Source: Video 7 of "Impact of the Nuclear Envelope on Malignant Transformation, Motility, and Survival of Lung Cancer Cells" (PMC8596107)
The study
The authors compare nuclear pore complexes in non-cancer and lung cancer cell lines, and test small compounds that act on the pore's permeability barrier, in flat cultures and in 3D cancer spheroids.

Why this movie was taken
It is the spheroid filmed without added compound; companion movies show spheroids in 2% 1,2-trans-cyclohexanediol or 2% 1,6-hexanediol. (The file is labelled Video 7, but file numbering leaves some doubt that it is not one of these.) The spheroid was made by hanging drop (10,000 cells) from primary pancreatic tumour cells of KPfC mice (mutant K-Ras and p53 in the pancreas), and embedded in a desmoplastic-like matrix of collagens I, III and IV, laminin and fibronectin. Single-panel greyscale video microscopy, no fluorescent marker. Imaging was at 37 °C, reported as every 5 min for 20 h; the clock printed in this file runs from 0 h to 12 h. Scale bar 200 µm.

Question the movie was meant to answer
How do the spheroid and the matrix around it behave over time, and is there any mechanical interaction between them?

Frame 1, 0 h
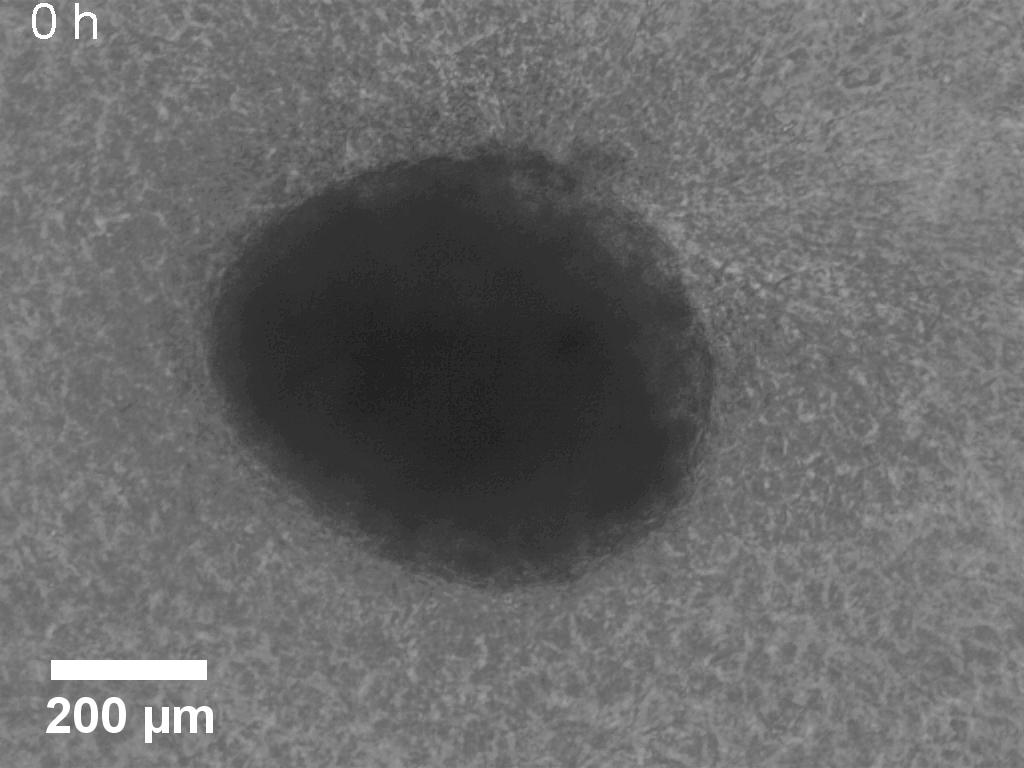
The tumour cells have packed into one cohesive mass of roughly 640 by 550 µm, dense enough to block most of the transmitted light, so only its rim can be read. These KPfC pancreatic cells carry mutant K-Ras and p53. Around them lies a fibrous gel of collagens, laminin and fibronectin that imitates desmoplastic stroma and appears here as a fine mesh.

In other spheroid systems, cell-cell adhesion and cortical actomyosin tension keep the mass compact, while rim cells grip collagen through integrins and pull on it. That traction can draw fibres inward and align them radially, giving cells tracks for invasion; proteases and growth pressure can also reshape the gel. The film tests whether such a mechanical exchange occurs, with the fibres serving as natural strain markers.

At 0 h the spheroid is intact and oval, and no invading strands leave its edge. Its margin is mostly smooth but looser on the upper right, where a small clump, probably loosely attached cells, protrudes. The mesh looks largely unoriented, though fibres beyond that looser side appear streaked away from the spheroid. This could be early traction or alignment left by gel casting; one frame cannot separate them, and only movement of the fibres will show whether force is being transmitted.

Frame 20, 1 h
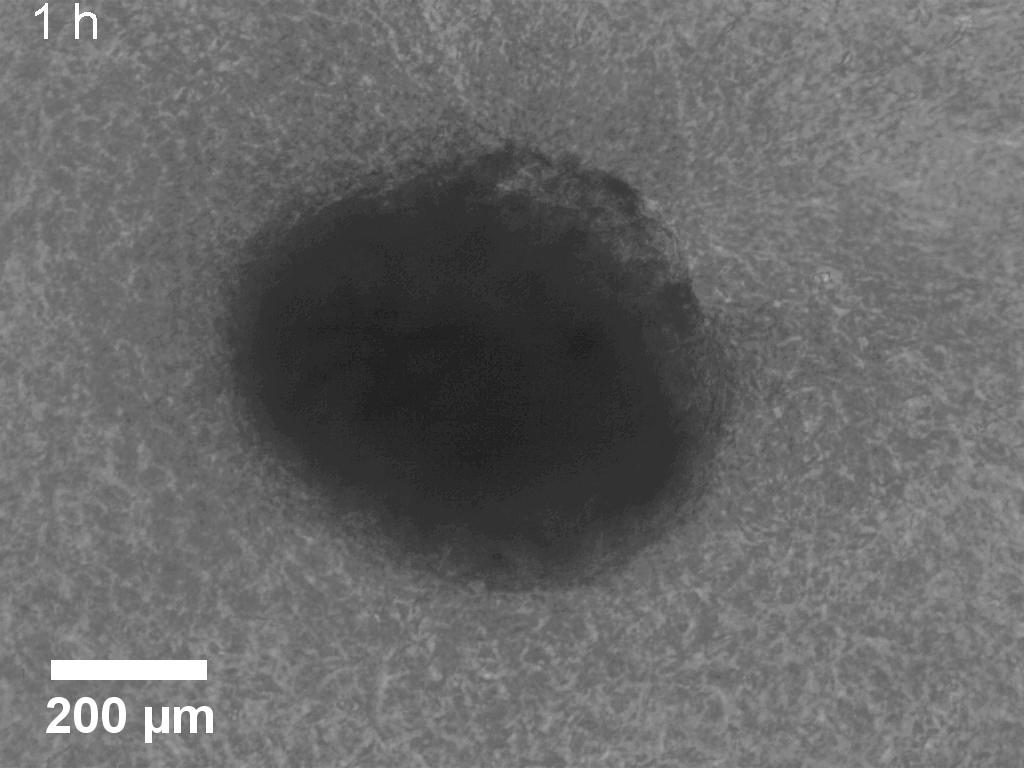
The spheroid has begun to draw the surrounding gel toward itself. Over about 1.5 h the fibre mesh moves inward on every side that can be followed, by roughly 8-18 µm at 400-500 µm from the spheroid's centre, and the gel shortens by about 3% along both axes. Drift cannot bring opposite sides together, and the spheroid keeps its size, so this is real deformation. Rim cells pulling collagen through integrins and actomyosin would probably produce it; fibrosarcoma spheroids reel in collagen this way before invading (PMC4791242). Shrinkage of the gel on its own is the main alternative.

The protruding clump ends about 15 µm closer to the spheroid's centre, nearly all within the first half hour, and forms a compact, dark shoulder. Cadherin adhesion and actomyosin tension may pull it in, or the incoming gel may press it in; tilting could contribute.

A later sideways move of about 25 µm is shared by the nearby gel, so it is mostly drift rather than contraction of the mass. Fibres above the top look slightly more radial, as inward pulling would make them, although focus also shifts. No invading strands are visible.

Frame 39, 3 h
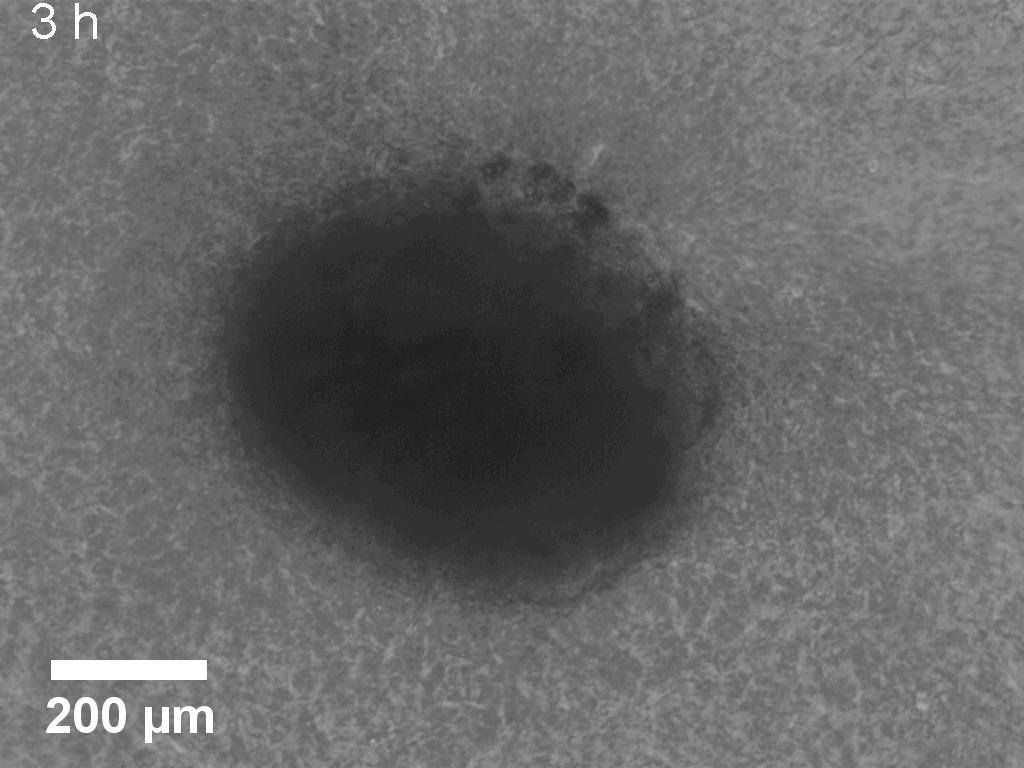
The spheroid keeps drawing the gel inward, now somewhat faster. In about 1.5 h the mesh approaches by roughly 11-23 µm on the sides that can be followed, and by about 45 µm far out beyond the loose flank; the gel shortens by 4-6% along each axis while the spheroid stays the same size. A refractile particle beyond that flank ends about 20 µm closer than drift explains and moves with the mesh around it, so it does report the gel. Inward traction through integrins is the likely cause. The greater movement farther out, on one side, suggests that the gel there is also freer to move, or shrinking in its own right.

The loose flank reorganises meanwhile. Its ragged layer resolves into several distinct dark clumps, probably cells gathering by mutual adhesion, although shed or dying cells are possible. The largest clump ends about 15-20 µm closer to the spheroid's centre.

The radial fibres above the top are slightly less distinct even as the gel converges, so streaking is a poor guide to pulling here. Thin curved layers beside the flank and lower edge could be compressed matrix or spreading rim cells. No invading strands appear.

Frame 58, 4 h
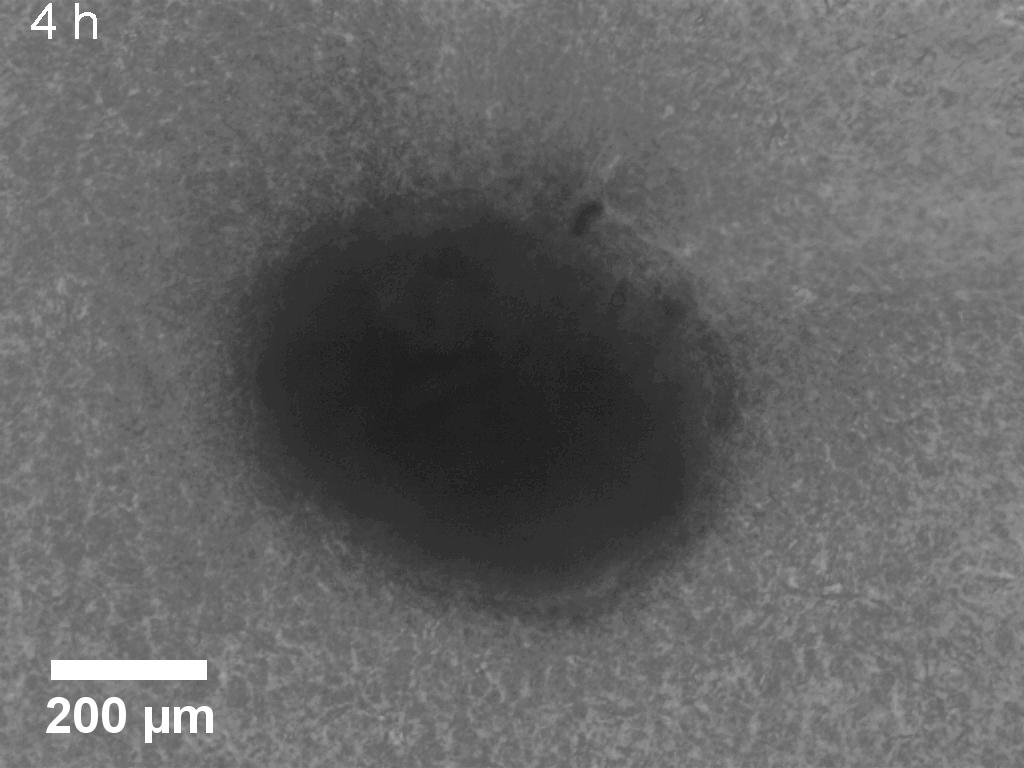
The matrix keeps converging on the spheroid while its loose flank simplifies. In about 1.5 h the gel 400-500 µm from the centre approaches by roughly 7-40 µm depending on the side, most above the top, and by more than 60 µm far beyond the loose flank. Gel above the top is again denser and more clearly radial, now in step with its measured inward movement, so inward tension on fibres gripped through integrins is a better explanation than focus alone. The spheroid does not shrink, so incoming matrix must be packing around it or passing over and under it.

Of the separate clumps seen at 3 h, only one stays sharply dark, while the others fade into a soft rim. Neighbouring cells have probably absorbed some of them, but focus also softens along this margin, so some may simply be out of view. The remaining clump, about 55 µm long, elongates and changes tilt repeatedly without leaving the rim, and comes only about 6 µm closer to the centre. Active cells pulling on neighbours or fibres would do this, although a loosely held, possibly dying cluster could be rocked by the moving gel.

The spheroid shifts modestly with the gel, and no invading strands emerge.

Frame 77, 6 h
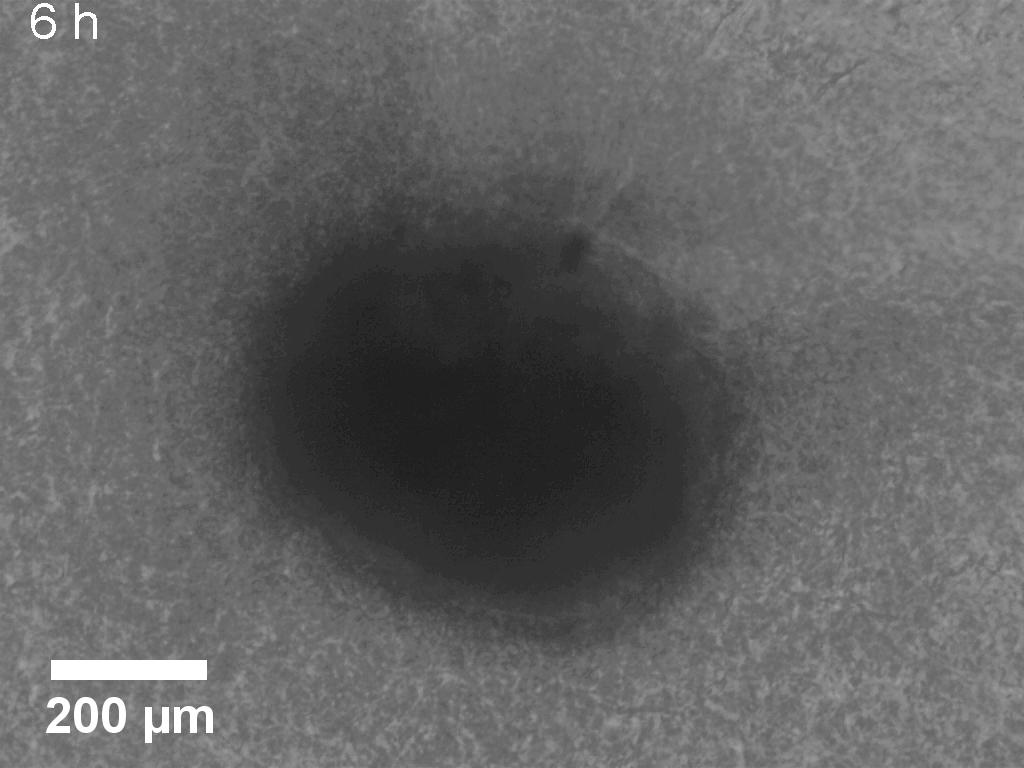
The spheroid is drawing its last loose cells into a smoother margin as the gel continues to close in. The remaining clump shifts inward in small steps, about 40 µm in all. The spheroid shares part of that movement, so roughly 15-25 µm is real approach. The gel just outside moves by nearly the same amount in the same direction, so the clump travels with the matrix: incoming gel may push it into the rim, or its cells may be pulling that gel in. It ends embedded in the rim, while the smaller clumps along the flank can no longer be distinguished. Cadherin adhesion and cortical actomyosin tension would round the flank this way, although softer focus also hides individual cells.

The spheroid itself does not shorten; its long and short axes are unchanged. Contraction is therefore in the matrix, which shortens by another 4-6% along each axis. Its approach is now very uneven, about 50 µm far beyond the loose flank but almost nothing directly beside the flank's far shoulder.

Beyond the top and flank, the gel keeps its dense, streaked zones, and fine streaks still fan out from beside the clump, as expected of matrix pulled inward through integrins. No invading strands emerge.

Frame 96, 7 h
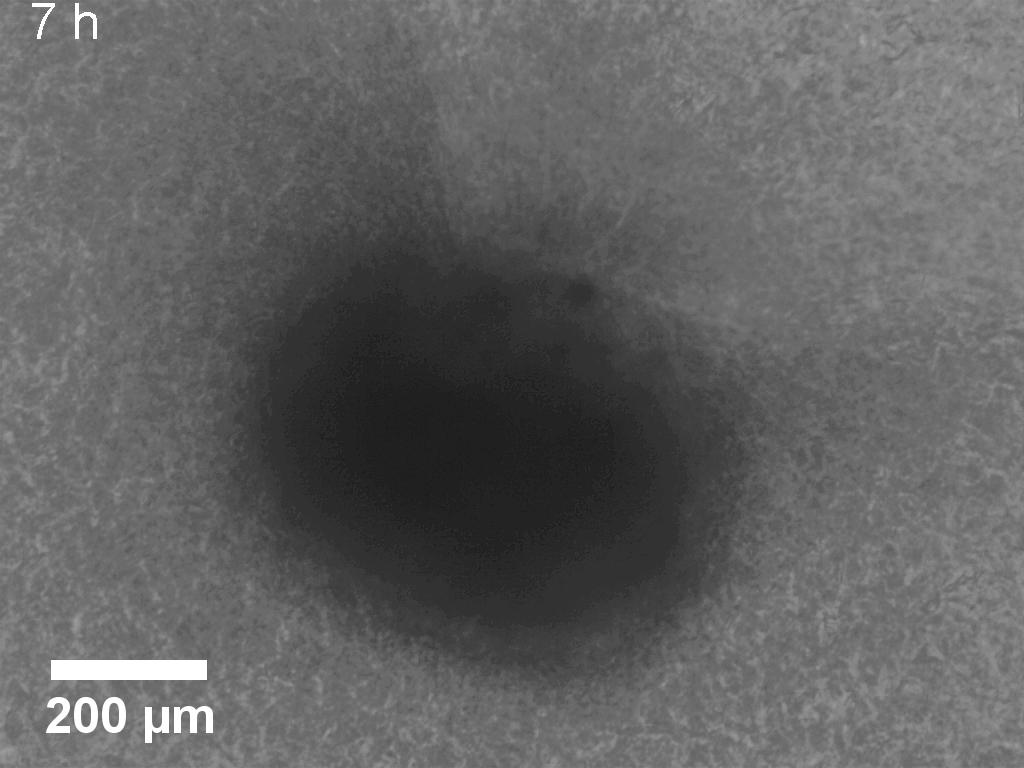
The spheroid moves as one cohesive body, without measurable contraction, in the middle of a converging matrix. Its body travels about 40-48 µm away from the gel above the top. Gel above it follows faster, by 50-65 µm, while gel on the opposite side moves the same way by only 25-30 µm, so matrix closes on it from both directions. Stage drift or gel movement can account for what all three share, but not for these differences. The spheroid is probably carried largely by the gel it is pulling on, displaced away from the side where the gel yields most.

The last loose clump moves nearly 60 µm, about as far as the gel beside it, and so comes roughly 5-10 µm closer to the spheroid's centre. It also becomes smaller and rounder while staying at the rim. Cortical tension and adhesion may be rounding these cells into the margin, although tilting, defocus or dying cells could look similar.

Above the top, the dense gel zone gains a sharper border running outward from the spheroid, and short fibres fan out beside the clump. With the mesh moving inward here, a condensed or folded band of matrix anchored to the rim is plausible, though refocusing could also sharpen it. No invading strands appear.

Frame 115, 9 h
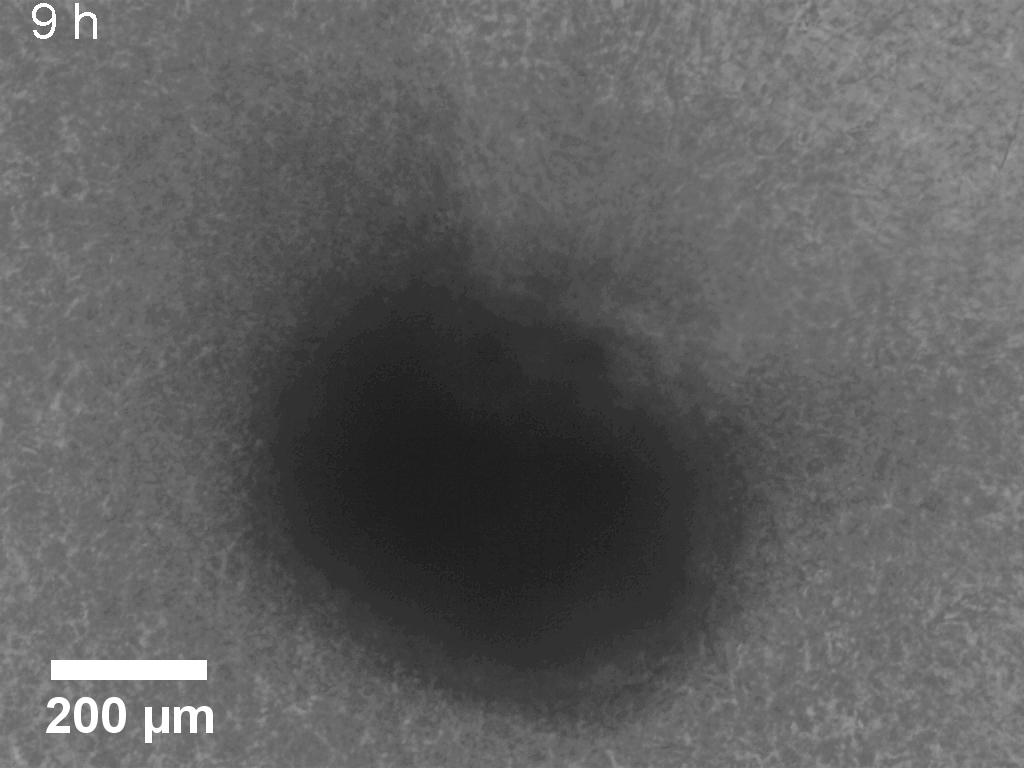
The gel and the cells embedded in the spheroid's loose flank move inward together, faster than the rest of the mass. The rim clump travels about 75 µm and the gel over the flank about 55-75 µm, while the opposite margin moves roughly 50 µm and the gel beyond it only 30-35 µm, all in the same direction. The clump therefore comes about 15-20 µm closer to the spheroid's centre, continuing its earlier approach. Rim cells reeling in matrix through integrins and actomyosin would move both; gel pressing the cells inward would look the same.

The flank now looks flattened and oblique beside a prominent shoulder. The dense body has not become measurably thinner there, so this is a change of outline more than a contraction of the spheroid, and the dense gel beside the shoulder adds to the impression of a hollow. The clump fades into the dark rim, as expected if adhesion is drawing these cells in, though tilting or loss of focus could also hide it.

The dense gel band above the shoulder stays continuous with the rim and moves inward at a similar pace. The gel as a whole shortens by another 4-7% along each axis. No invading strands leave the rim.

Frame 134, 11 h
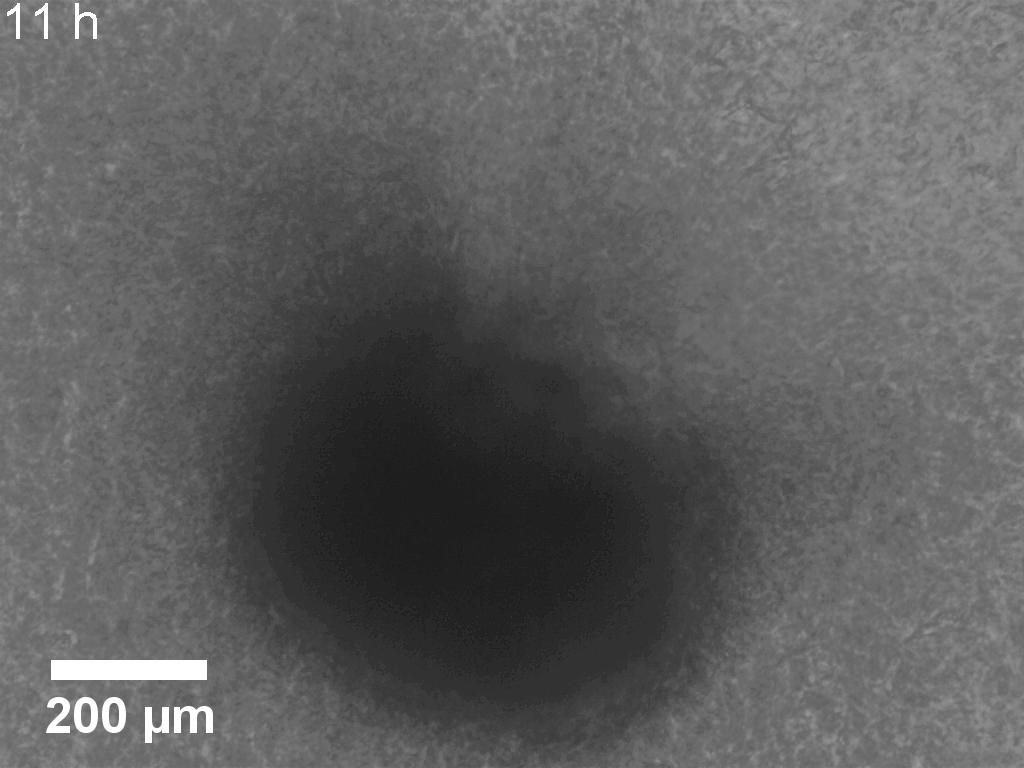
The spheroid continues to move as one cohesive mass, and the gel continues to gather around it. The clump embedded in the flank shifts by about 60 µm, the opposite margin and body by roughly 45-50 µm in a similar direction, partly through a sideways move that the gel shares. The clump thus comes only some 5-12 µm closer to the spheroid's centre. Gel above the flank moves farther, 65-75 µm toward the body, while gel beyond the opposite margin moves about 25-35 µm the same way, so the matrix still closes in from both sides.

Two small dark clumps become discernible again within the flattened flank, so the fading at 9 h was at least partly loss of focus rather than complete absorption. Adhesion still holds these cells in the rim.

The dense gel band above the shoulder stays joined to it, and a second hazy dense zone persists beyond the opposite shoulder. Shared drift cannot explain gel that approaches the spheroid; matrix gathered and held there by rim cells through integrins could, with shrinkage of the gel itself as the alternative. The mass is not getting smaller, so the work is being done on the matrix. No invading strands are visible.

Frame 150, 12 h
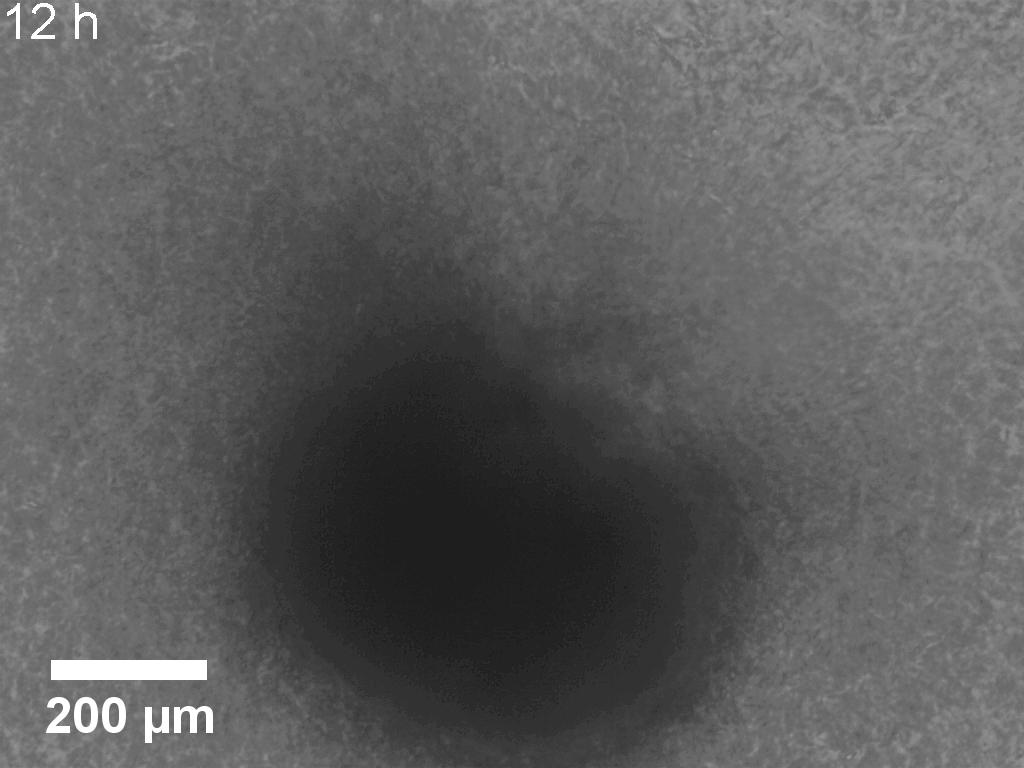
The spheroid remains one cohesive mass, with no shrinkage, while the gel closes on it faster than at any earlier time. In under 1.5 h the matrix shortens by about 10% along the axis through the top and 4% across it. Gel above the loose flank moves roughly 60-90 µm toward the body. The spheroid itself moves about 35-45 µm in that direction, and gel beyond the opposite margin only 20-25 µm. Common drift contributes small back-and-forth shifts but cannot produce this convergence.

The two clumps fade again and the flank looks smoother and more oblique. Adhesion and cortical tension may be closing these cells into the rim, helped by the incoming gel, but their earlier return makes focus an equally good explanation.

The dense gel band above the shoulder stays joined to the rim, and the gel around most of the spheroid is darker than at the start, as condensed matrix would be, although defocus of the mass also spreads its shadow.

After 12 h, no invading strands are visible. The cells have most likely spent this period gathering the matrix through integrins and actomyosin. The inward movement of the gel is clear; that cell traction drives it is an inference.

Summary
KPfC tumour cells hold together as one cohesive spheroid, most likely through cadherin adhesion and cortical actomyosin tension, and the fibrous gel around them steadily converges on it. At 0 h the mass is oval, about 640 by 530 µm, with one loose flank. From the first frames to the last, the mesh moves inward on every side that can be followed. Gel that starts about 400-550 µm from the spheroid's centre ends roughly 60-190 µm closer by 12 h, and gel in the far corner beyond the loose flank almost 280 µm closer. The pace roughly doubles over the film. The spheroid does not shrink. It is displaced by some 200 µm or more, away from the side where the gel moves most; about three quarters of this is shared with the surrounding gel. Its loose flank resolves into clumps at 3 h, keeps one distinct clump to 7 h, and becomes flattened by 9 h; the clump moves inward with the adjacent gel. Gel near the rim looks denser and darker. No invading strands appear at any time.

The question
The movie answers this largely: spheroid and matrix move in a mechanically connected way. Convergence from opposite sides cannot be drift, and a spheroid of constant size rules out a change of magnification. In the first 7-8 h, gel near the rim approaches by about 25-85 µm depending on the side, comparable to the 68 µm in 7 h measured around fibrosarcoma spheroids, where inhibiting myosin II or ROCK cut it to 6 µm and depleting β1-integrin to 19 µm (PMC4791242). In other spheroids, collagen contraction also begins immediately after seeding (PMC4896628). Cell traction is therefore the likely cause here, though nothing in this film reports force. In both companion films with hexanediol or cyclohexanediol, gel and spheroid stay almost still (gel moving about 6 µm or less over 11-12 h). That fits this film being the one without compound, and argues against passive shrinkage of every gel, but it is one spheroid per condition and the compounds could alter the gel itself.

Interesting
1. Beyond the loose flank, gel far from the spheroid moves inward more than gel close to it (0-12 h). A pull from a small body in a firmly held elastic gel should fade with distance, so the gel may be detached or free-edged on that side, or shrinking in its own right. The pattern is certain, the cause a guess. In glioblastoma spheroids, surface tension and fluid flow through the gel also contract distant matrix before migration (PMC11069407). A cell-free gel, a wider view with embedded beads, and blebbistatin or β1-integrin block would separate these.

2. Matrix moves in while the spheroid keeps its size. It probably condenses at the rim, where the gel darkens, or slides over and under the mass, whose rim also blurs. Confidence is moderate because defocus darkens the rim too. Confocal reflection of collagen in z-stacks would tell.

3. Peripheral clumps separate (3 h), mostly fade (4-6 h), and two briefly reappear (11 h). They could be living cells hauling matrix and being reincorporated, or dying cells pushed in by the gel. Their presence is certain, their fate is not. Nuclear labelling, a caspase reporter and z-stacks would settle it.

